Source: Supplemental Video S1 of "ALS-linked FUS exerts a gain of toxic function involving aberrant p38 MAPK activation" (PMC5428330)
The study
The authors ask how variants of the protein FUS linked to the motor neuron disease ALS affect axons, using isolated squid axoplasm, cultured mouse motor neurons and human post-mortem tissue. They also test the role of the kinase p38 MAPK.

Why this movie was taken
It is the live imaging of axon outgrowth in motor neurons from E12.5 mouse embryos, transfected at 2 days in vitro and filmed at 3 days. Neurons received FLAG/HA-tagged human FUS (normal WT, or ALS-linked R521G or P525L) plus GFP. They were kept in 20 µM MW069, a p38 MAPK inhibitor, or an inactive analogue as control. Green is GFP, which marks transfected cells and makes axons visible; FUS itself is not shown. Widefield, 20x lens, one frame every 10 min for 1 h; the printed clock is in minutes. Scale bar 50 µm. The first and last frames show different fields, so the conditions probably play one after another with the clock restarting; their order is not known from the text. One axon is followed per condition.

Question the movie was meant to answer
How does the followed axon behave over one hour in each condition, and does it depend on the FUS variant or the inhibitor?

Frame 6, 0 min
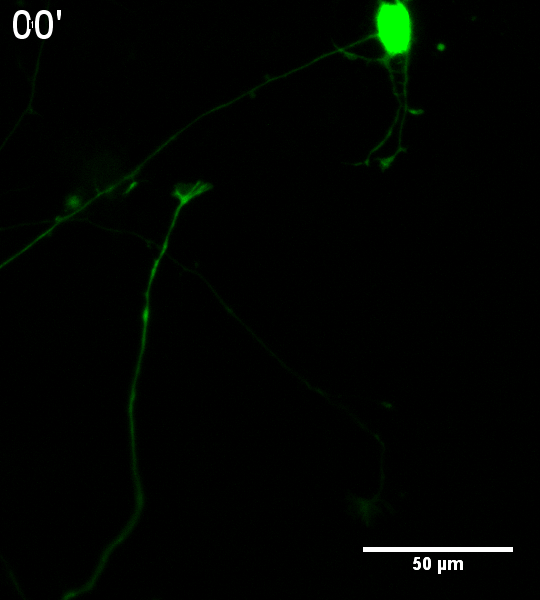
These embryonic motor neurons are building axons in culture, each led by a growth cone. The movie opens with a card naming normal human FUS with the inactive MW069 analogue, so this first clip is the baseline: FUS is not mutant and p38 is left uninhibited. In growth cones generally, actin polymerises at the leading edge while myosin pulls the network rearward; adhesion turns that force into advance, and microtubules entering behind consolidate new shaft. Elongation also needs membrane and proteins carried out from the cell body by kinesin. In other work, p38 MAPK activated by mutant SOD1 phosphorylates kinesin-1 and impairs this transport, and MW069 prevents it [PMC3680447], so the experiment asks whether ALS-linked FUS slows or destabilises axon growth, and whether blocking p38 restores it.

At the start, the transfected neurons look polarised and intact. One soma, rich in GFP, sends out a long, thin process, probably its axon, that leaves the field, plus shorter neurites with small terminal expansions. An axon from a cell outside the field ends in a broad, fan-shaped growth cone, a form compatible with exploration, and its shaft is continuous with a few mild swellings. A fainter axon crosses it and ends in a splayed cone with finger-like projections, probably filopodia. Its dimness probably means less GFP or a thinner process, and says nothing about FUS level. One frame cannot show whether any tip is advancing, paused or retracting.

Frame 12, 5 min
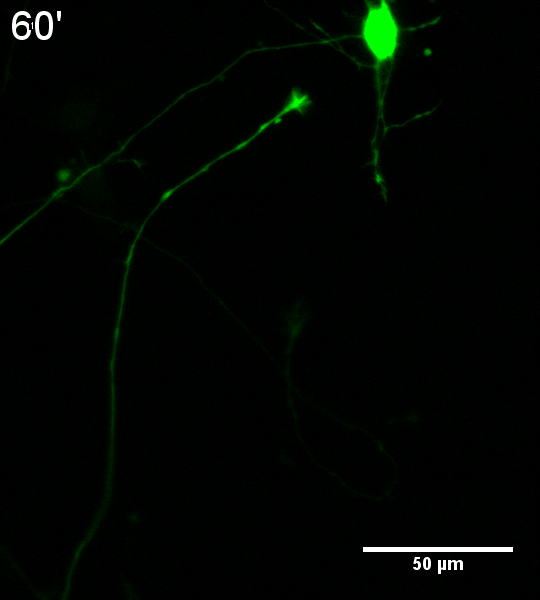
The followed axon grows almost continuously, its tip advancing about 50 µm over the printed hour. Its cone swings toward the neighbouring soma by 20 min and then keeps that heading, so the earlier fan was an exploring cone. It spreads into projections, narrows to a compact, GFP-rich wedge, then flares again at 60 min. This probably reflects cycles of actin protrusion and consolidation, with microtubules stabilising new shaft behind. The older shaft shifts sideways and loses a kink near its origin, but that releases only about 3 µm of slack. The bend behind the cone moves outward rather than cutting the corner, as towing would make it do. Most of the gain, roughly 48 µm along the path, is therefore probably added length, with the shaft only loosely attached. The swellings persist without breaks, so the axon is not fragmenting.

The faint axon grows at least as far, looping back across its own shaft near 40 min without collapsing. The soma's short neurites mostly remodel their tips and side branches.

Cytoskeletal assembly and supply are therefore adequate with normal FUS and uninhibited p38. Two growing axons in this baseline field set an expectation for the other conditions, but not its range.

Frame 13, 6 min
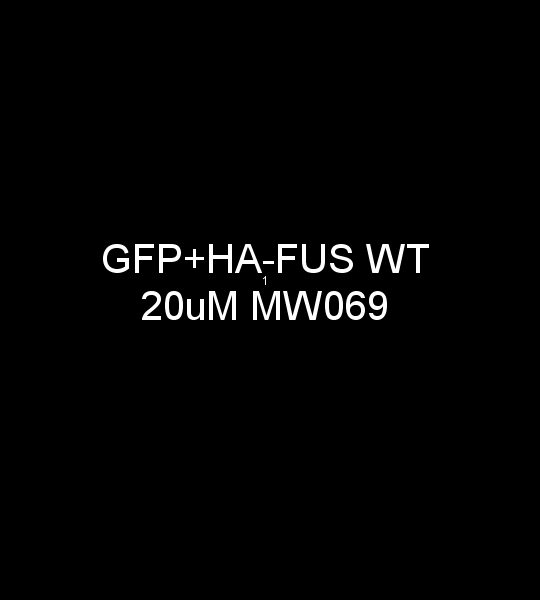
No neuron is in view, so this interval shows no further axon behaviour. The card names normal human FUS with the p38 inhibitor MW069 at 20 µM. Because a card also opened the movie, each card introduces the clip that follows it: the axon that just grew about 50 µm had normal FUS with the analogue, and the next one receives the active drug.

This condition tests what p38 inhibition does when the expressed FUS is not mutant. If normal FUS leaves p38 at a low basal level, kinesin-based supply should already be adequate and the inhibitor should change growth little. Faster growth would suggest that basal p38 restrains axons, while stalling would suggest that growth cones need some p38 activity or that the drug is harmful. One axon per condition can only illustrate these possibilities.

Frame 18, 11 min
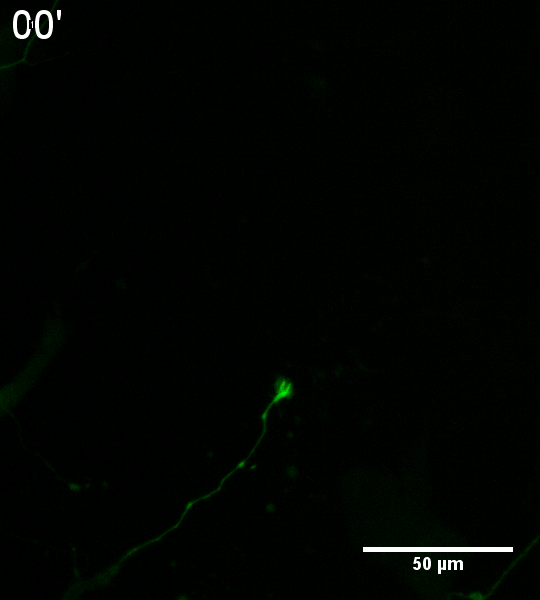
A different motor neuron is now being followed, and its axon starts the hour with a growth cone built for exploration. By the card that introduces it, this axon carries normal human FUS with p38 inhibited by MW069, and it is to be compared with the first clip, which had normal FUS with the inactive analogue.

The axon runs unbroken for about 100 µm into open territory and ends in a compact fan about 7 µm across. Inside it, GFP-rich prongs sit within a dimmer veil. GFP fills cell volume, so the prongs are probably thicker cytoplasm, perhaps where microtubules splay in, and the veil a thin actin-rich lamellipodium, though widefield blur could contribute. The shaft bends at several small swellings, which may mark adhesion points, past turns or local cargo build-up; similar swellings did not prevent growth in the first clip.

At this dose the inhibitor has evidently not abolished the cone or fragmented the axon. Whether the tip advances cannot be judged yet.

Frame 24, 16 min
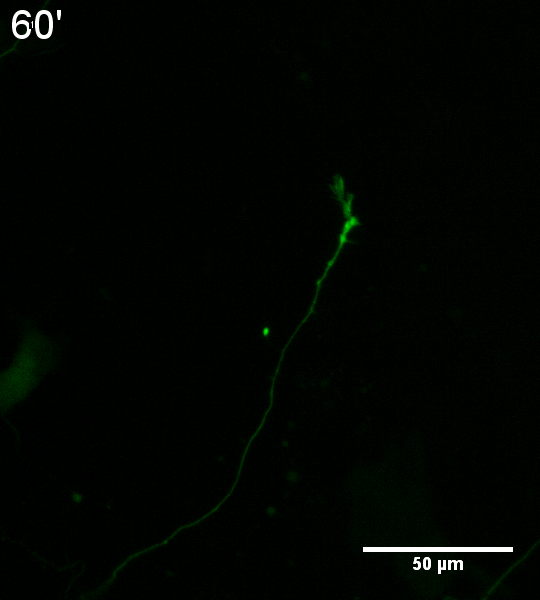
The axon grows vigorously, its tip advancing about 70 µm in the hour and its shaft gaining about 80 µm along its path without a lasting pause, while the growth cone keeps choosing between directions. The cone hooks to one side by 10 min and divides into two lobes by 20 min. The lobe on the opposite side then becomes the leading path. A GFP-rich body remains where the losing lobe stood, and from 40 min a faint thread ties it to the shaft, so it is probably the shrunken remnant of that lobe rather than drifting debris. The cone splits again at 40 min, then narrows and extends. Competing protrusions are probably resolved when microtubules and adhesions favour one.

The older shaft loses its kinks and bows outward instead of cutting the corner, which argues against simple towing and for added length. New swellings and short side projections appear near the cone.

With normal FUS, p38 inhibition by MW069 therefore permits fast growth. The larger advance than in the first clip cannot be called acceleration from single axons, and a dim neighbouring neurite barely advances in the same field.

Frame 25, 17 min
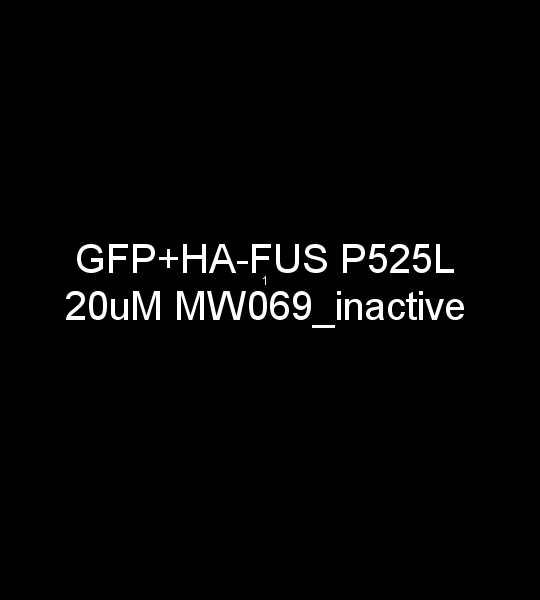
No axon is in view, so the system shows nothing new; the card names ALS-linked P525L FUS with the inactive MW069 analogue, which leaves p38 uninhibited, for the axon that follows. Normal FUS was shown with the analogue and then the drug, so the mutant pair probably follows the same order.

In other work, P525L damages the C-terminal nuclear localisation signal, weakens binding to the import receptor transportin-1 more than 700-fold and leaves most FUS in the cytoplasm [PMC3466232]. P525L FUS does not slow kinesin-1 directly in vitro [PMC7957795], so any transport defect would need an intermediate, which could be p38 limiting kinesin-based supply to the growth cone. That predicts slower growth, pausing or retraction, perhaps without axon fragmentation. The prediction is not one-sided, because stem-cell-derived P525L motor neurons branch more and regrow more after axotomy [PMC8410767]. Steady growth would argue against a strong effect within this hour, though one axon cannot settle it.

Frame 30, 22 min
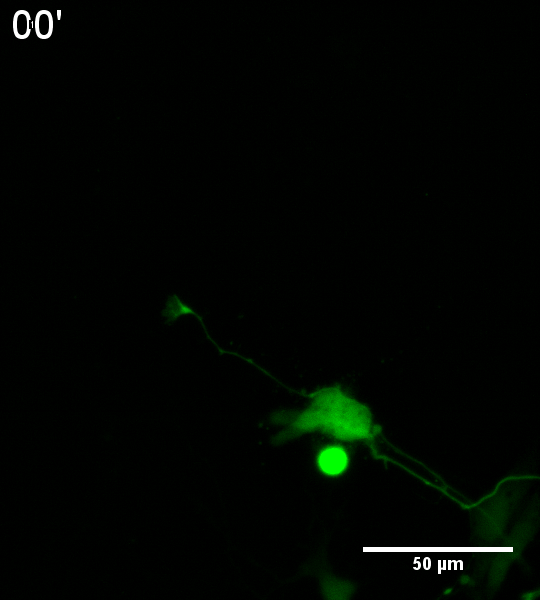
A different neuron's axon is now followed, and it starts the hour with an exploratory growth cone. By its card, the neuron expresses P525L FUS with p38 uninhibited. The cone is a fan about 9 µm wide, with a GFP-rich wedge at its neck, probably where microtubules and organelles enter, and a dim, ragged veil that is probably a thin actin-rich lamellipodium. Mutant FUS has therefore not abolished the cone, and the roughly 50 µm of shaft beyond the broad GFP-filled cell is unbroken, with mild kinks and swellings like those seen before.

The axon may arise from that cell, but it seems to continue along the cell's edge, so it could come from a neuron beyond, perhaps through one of the two processes on the far side. The broad, veiled cell could itself be non-neuronal.

The compact, very bright sphere beside it is probably a rounded or dying transfected cell; one such cell does not show FUS toxicity. Whether this axon advances or stalls cannot yet be judged.

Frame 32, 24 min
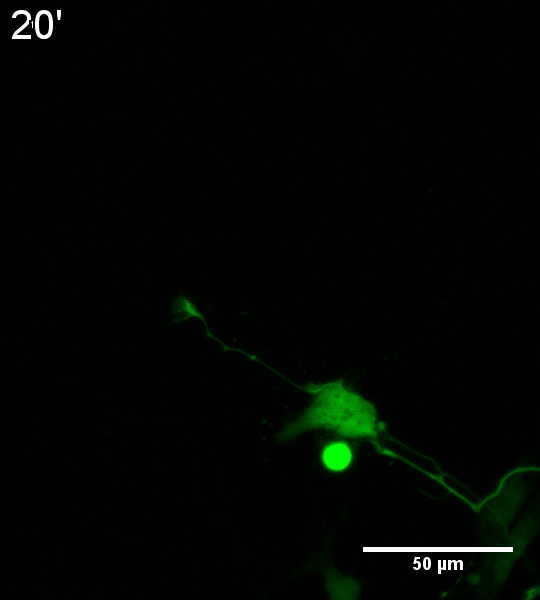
This axon is stalled, although its growth cone keeps working. Measured against the neighbouring sphere and broad cell, which drift together, the tip gains nothing over 20 minutes and ends perhaps 2 µm back; the first two axons averaged about 17 and 23 µm per 20 minutes. At 10 min the cone narrows into a fork with one slender forward projection, and the shaft behind it straightens. By 20 min the projection has gone, the fan has re-spread and the distal bends are back. Actin protrusion thus seems active, but new ground is not consolidated, perhaps because adhesion, microtubule entry or kinesin-delivered supply is insufficient. The two older kinks barely move, probably marking anchored points, and the shaft stays unbroken.

This fits slower growth with P525L FUS and uninhibited p38, but normal cones also pause.

The broad cell withdraws one of its lobes. The axon now traces more clearly along that cell's edge, favouring an origin beyond it.

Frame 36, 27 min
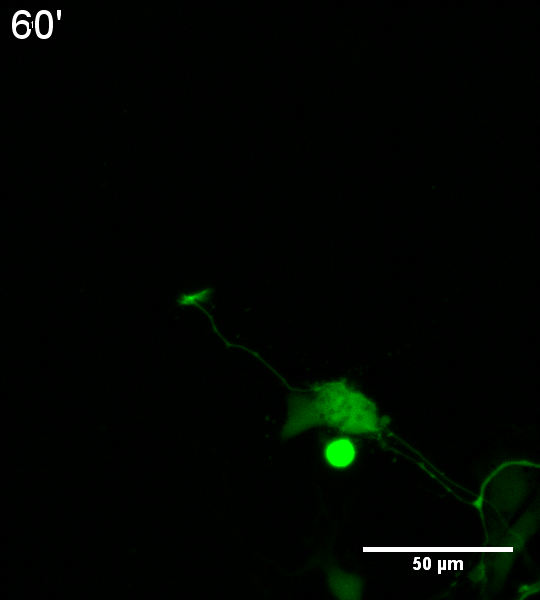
The axon fails to lengthen for the whole hour, because its growth cone keeps losing the ground it gains. The cone swings sideways into a narrow wedge at 30 min, turns again on a curved neck at 40 min, and re-fans at 50 min, about 7 µm ahead. By 60 min that gain is gone and the cone lies across the shaft with two opposed lobes. Actin protrusion and steering therefore persist, while the missing step is probably consolidation by adhesion and microtubules, or the supply that supports it. The older kinks and unbroken shaft argue against collapse or degeneration.

The broad cell spreads its lobe again, and the axon bends along that edge, perhaps displaced by it. Upstream, a thick process thins as its branch point gains GFP and sends out a new branch. If this is the same axon, cytoplasm may be diverted from the followed tip.

Little net growth fits P525L FUS without p38 inhibition, but does not prove it.

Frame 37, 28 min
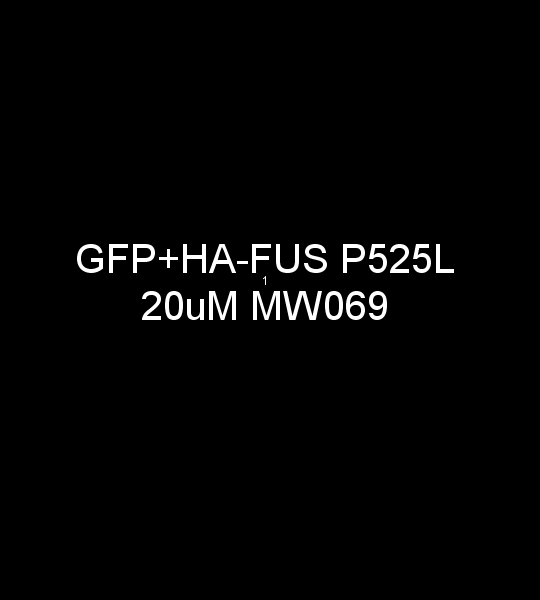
No axon is in view, so the system shows nothing new; the card names P525L FUS with p38 inhibited by MW069 for the axon that follows. It completes an analogue-then-drug pair for this mutant, matching the pair already shown for normal FUS, so the stalled axon is this condition's untreated counterpart.

This condition tests whether p38 activity is what holds back growth when FUS is mutant. The stalled cone still protruded and steered but did not keep its gains. If active p38 limits kinesin-based supply, inhibiting it should let the next cone consolidate shaft and advance. Continued stalling would point to p38-independent effects, perhaps altered RNA handling by cytoplasmic FUS. Even fast growth would be ambiguous: the axon with normal FUS and the drug advanced 70 µm, against about 50 µm with the analogue, so MW069 might promote growth generally, and a different neuron cannot show rescue directly.

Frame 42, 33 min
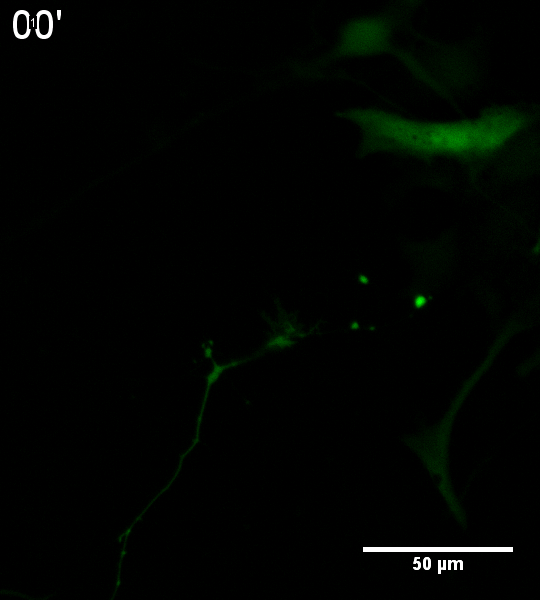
A different neuron's axon is now followed, and it starts the hour with a large, actively exploring growth cone. By its card, it expresses P525L FUS with p38 inhibited by MW069. The cone spreads about 15–20 µm, wider than the cones that opened the previous two clips, with a GFP-rich base and a dim fringe of finger-like projections, probably actin-based filopodia and lamellipodium. Size alone does not predict speed, because paused cones often spread too.

The axon runs unbroken for roughly 80 µm to a thickened branch point. From there one arm carries the cone about 25 µm farther, while the other is a short stub ending in clustered beads. The stub is probably a losing branch being withdrawn or pinched off, though local fragmentation is possible. A very faint thread leaves the cone's fringe and runs through two beads toward the largest of the bright bodies beyond, beside a dim cell. That body is therefore probably this axon's own material on a fine process or retraction fibre; another body, off the thread, cannot be assigned. Whether the tip advances cannot be judged yet.

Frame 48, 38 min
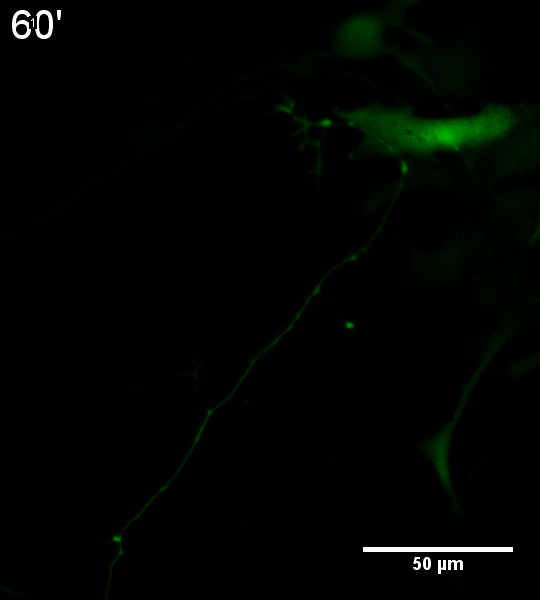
This axon adds the most length so far, roughly 110 µm along its path in the hour with no lasting stall, against about 80 µm for the axon with normal FUS and MW069. Because it turns, its tip ends only about 75 µm from its start, close to that axon's 70 µm. Its cone forks at 20 min, then gains about 30 µm by 30 min. It slows on meeting the broad cell, turns, crosses that cell and emerges branched by 60 min. The cell surface probably offers adhesion, and the swelling at the turn may be an anchor.

The older shaft loses kinks, while its branch point slides about 13 µm back toward the axon's origin, so forward towing cannot explain the gain. New length must be assembled and supplied. The beaded stub gives way to a fine side branch, arguing against fragmentation. The largest body on the thread beyond the cone is gone by 20 min, while a large body now sits about 23 µm nearer the shaft on that thread, then dims by more than half. It is probably the bulb of a process being drawn in, its cytoplasm perhaps returning to the axon.

This contrast with the stalled axon fits p38 limiting growth with P525L FUS. A general MW069 effect or neuron-to-neuron variation remains possible.

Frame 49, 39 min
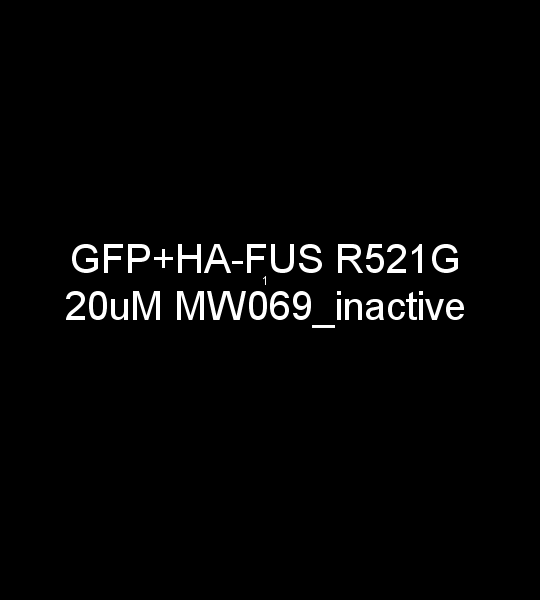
No axon is in view, so the system shows nothing new; the card names a second ALS-linked variant, R521G FUS, with the inactive MW069 analogue, which leaves p38 uninhibited, for the axon that follows. The analogue again comes first, as it did for normal and P525L FUS.

This condition tests whether stalling is shared between FUS mutants. In other work, R521G weakens binding to transportin-1 only about 15-fold and leaves FUS in both nucleus and cytoplasm, whereas P525L weakens it more than 700-fold and puts most FUS outside the nucleus [PMC3466232]; P525L is also linked to more aggressive, often juvenile disease. If the amount of cytoplasmic FUS sets p38 activation, this axon should probably be slowed less. A comparable stall would fit a shared mutant property, perhaps altered FUS conformation, acting through p38. Steady growth would suggest a weaker or variant-specific effect, or simply neuron-to-neuron variation.

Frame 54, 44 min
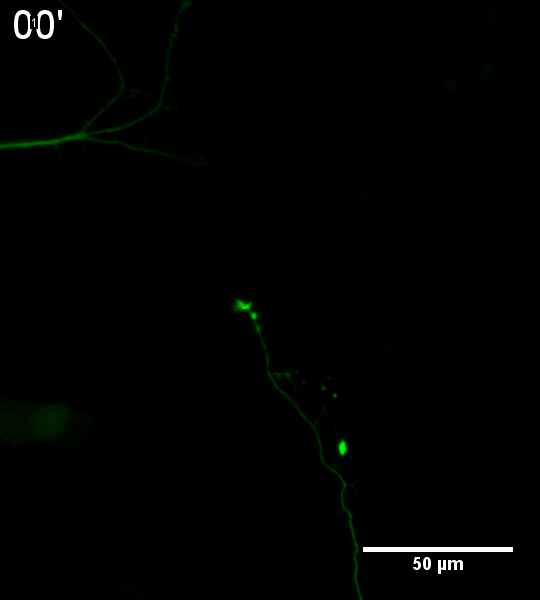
A different neuron's axon is now followed, and it starts the hour with a small, GFP-rich growth cone. By its card, the neuron expresses R521G FUS with p38 uninhibited. The cone is only about 6 µm across, with short, blunt points and little dim veil. Two bright beads sit just behind it on the neck, perhaps cytoplasm or cargo gathering near the tip. This form could mean a consolidating, paused or retracting cone.

The axon is unbroken for roughly 110 µm, so the mutant has not fragmented it. Several fine side projections leave the shaft, one comb-like and another faint and trailing off toward isolated beads. These are probably abandoned branches or retraction remnants, like the previous clip's beaded stub. The brighter body beside the shaft is joined to it by a very faint looping thread, so it is probably the swollen end of a thin side process rather than a fragment already shed.

A neighbouring thick process splits into three thin branches, one ending in a dim cone, offering a comparison in the same field. Whether either advances cannot be judged yet.

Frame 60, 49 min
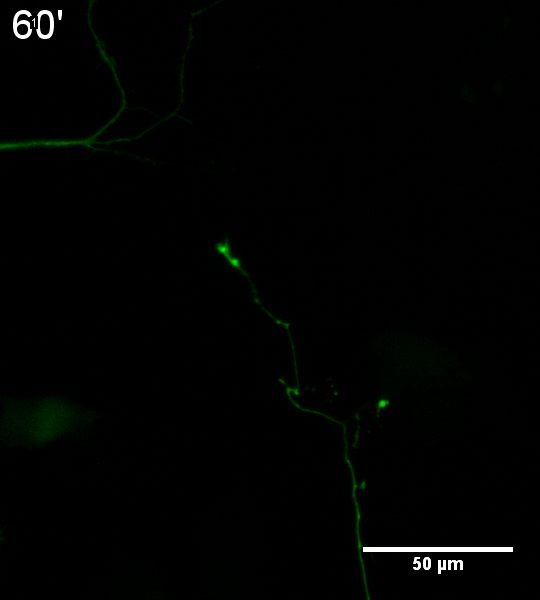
This axon advances, but slowly and unevenly. Its tip makes about 13 µm in the first 20 minutes, nearly stalls while turning, then regains some pace, for about 20 µm net. R521G FUS without p38 inhibition thus accompanies less advance than in the other growing axons but more than in the P525L axon. That pattern fits a milder defect, though single neurons cannot rank variants.

The cone re-spreads several times, so protrusion persists. The shaft gains roughly 30 µm along its zigzag path, so part of the new length goes into bends. The distal shaft also shifts onto the comb-like branch, making a sharp kink, probably through uneven adhesion.

The tethered body stretches from 30 min, then moves about 20 µm to the edge of a faint cell, its tail breaking into beads and separating from it. A small bead travels ahead toward the same cell, whose margin reaches out to meet it. Both look pulled along one line, and that cell may be doing the pulling. The main axon stays unbroken.

Nearby, one branch extends out of the field, while the dim-coned branch thins and loses GFP although its faint end stays in place, so it drains rather than clearly withdrawing.

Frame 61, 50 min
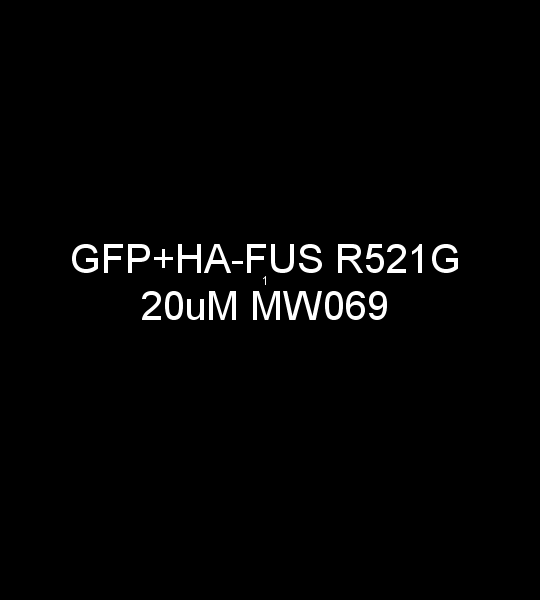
No axon is in view, so the system shows nothing new; the card names R521G FUS with p38 inhibited by MW069 for the final axon. All six variant-and-drug combinations have now been named, each with the analogue before the drug, so every treated axon has an untreated counterpart with the same FUS.

This condition tests whether p38 also limits growth with the variant that slowed the previous axon without stopping it. That axon gained about 30 µm of shaft but only 20 µm of tip advance, so supply may not have been its only limit; unstable adhesion or steering probably cost it distance too. If p38 chiefly restricts kinesin-based supply, inhibition should raise shaft addition, though the path could stay crooked. A tip advance well above 20 µm would match the P525L pair, whereas continued slow growth would suggest a p38-independent limit, or simply variation between neurons.

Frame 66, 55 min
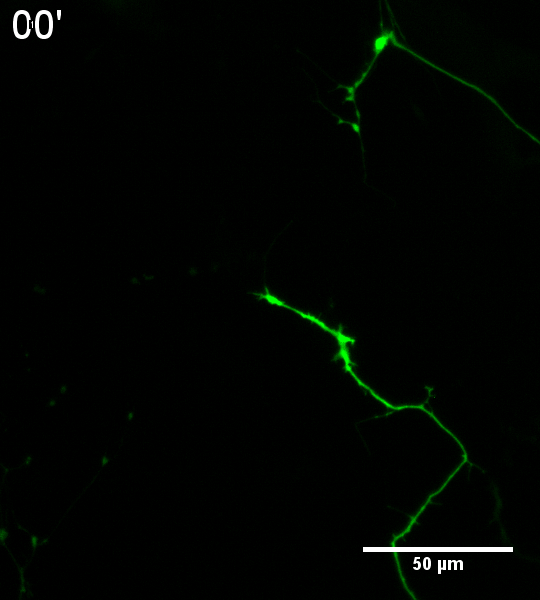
A different neuron's axon is now followed, and it starts the hour with a compact, GFP-rich growth cone carrying a few finger-like projections, probably filopodia. By its card, the neuron expresses R521G FUS with p38 inhibited by MW069.

The axon runs unbroken for roughly 150 µm within the field. Fine side branches leave at several of its bends, so each turn may record a past cone split in which one path won. About 30 µm behind the tip, the shaft swells into a spiky, GFP-rich stretch. This could be a former cone site, a branch forming, or a growth-cone-like wave of actin and cytoplasm, which in cultured hippocampal neurons travels toward the tip [PMC5372798]. A very faint thread, about 25 µm long, leaves the cone to one side and may be a retraction fibre, a thin exploratory process or another cell's neurite.

A neighbouring neurite also ends in a thin, faint extension beyond its GFP-rich part, offering a second tip to follow in this field. Dim bead chains elsewhere cannot be assigned to this axon or treated as FUS toxicity. Whether the tip advances cannot be judged yet.

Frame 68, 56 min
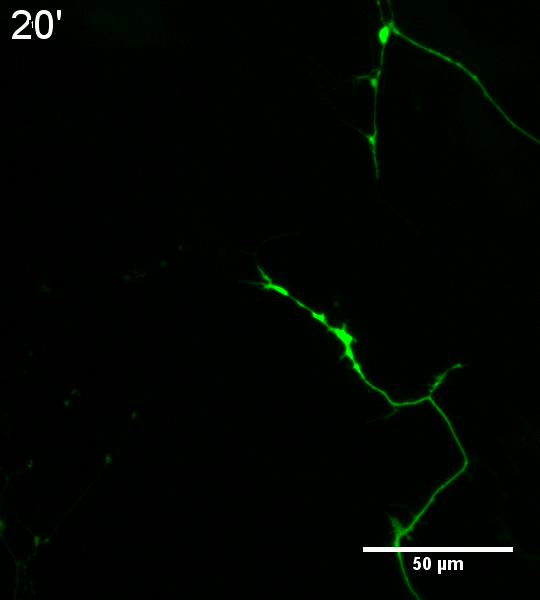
This axon advances only modestly, putting part of its growth into side branches. The tip gains about 8 µm in 20 minutes, as the growth cone sends a GFP-rich prong along the base of the faint side thread. That thread is therefore probably the cone's own exploratory process, now filling with cytoplasm.

The spiky stretch behind stays nearly in place, so it is not travelling as a whole. The shaft ahead of it thins and leaves a separate GFP-rich body, perhaps a cytoplasmic packet moving forward, or simply uneven redistribution.

One side branch lengthens by about 9 µm, and its base shifts the same way while the adjoining shaft straightens, suggesting that it pulls. The longer branch nearby withdraws, and a spiky fan forms farther back on the shaft. In the same field, the neighbouring neurite's faint extension advances about 13 µm, faster than the followed tip.

MW069 with R521G FUS has not yet taken this axon beyond the roughly 13 µm gained by the untreated R521G axon in its first 20 minutes. Diverted supply could contribute.

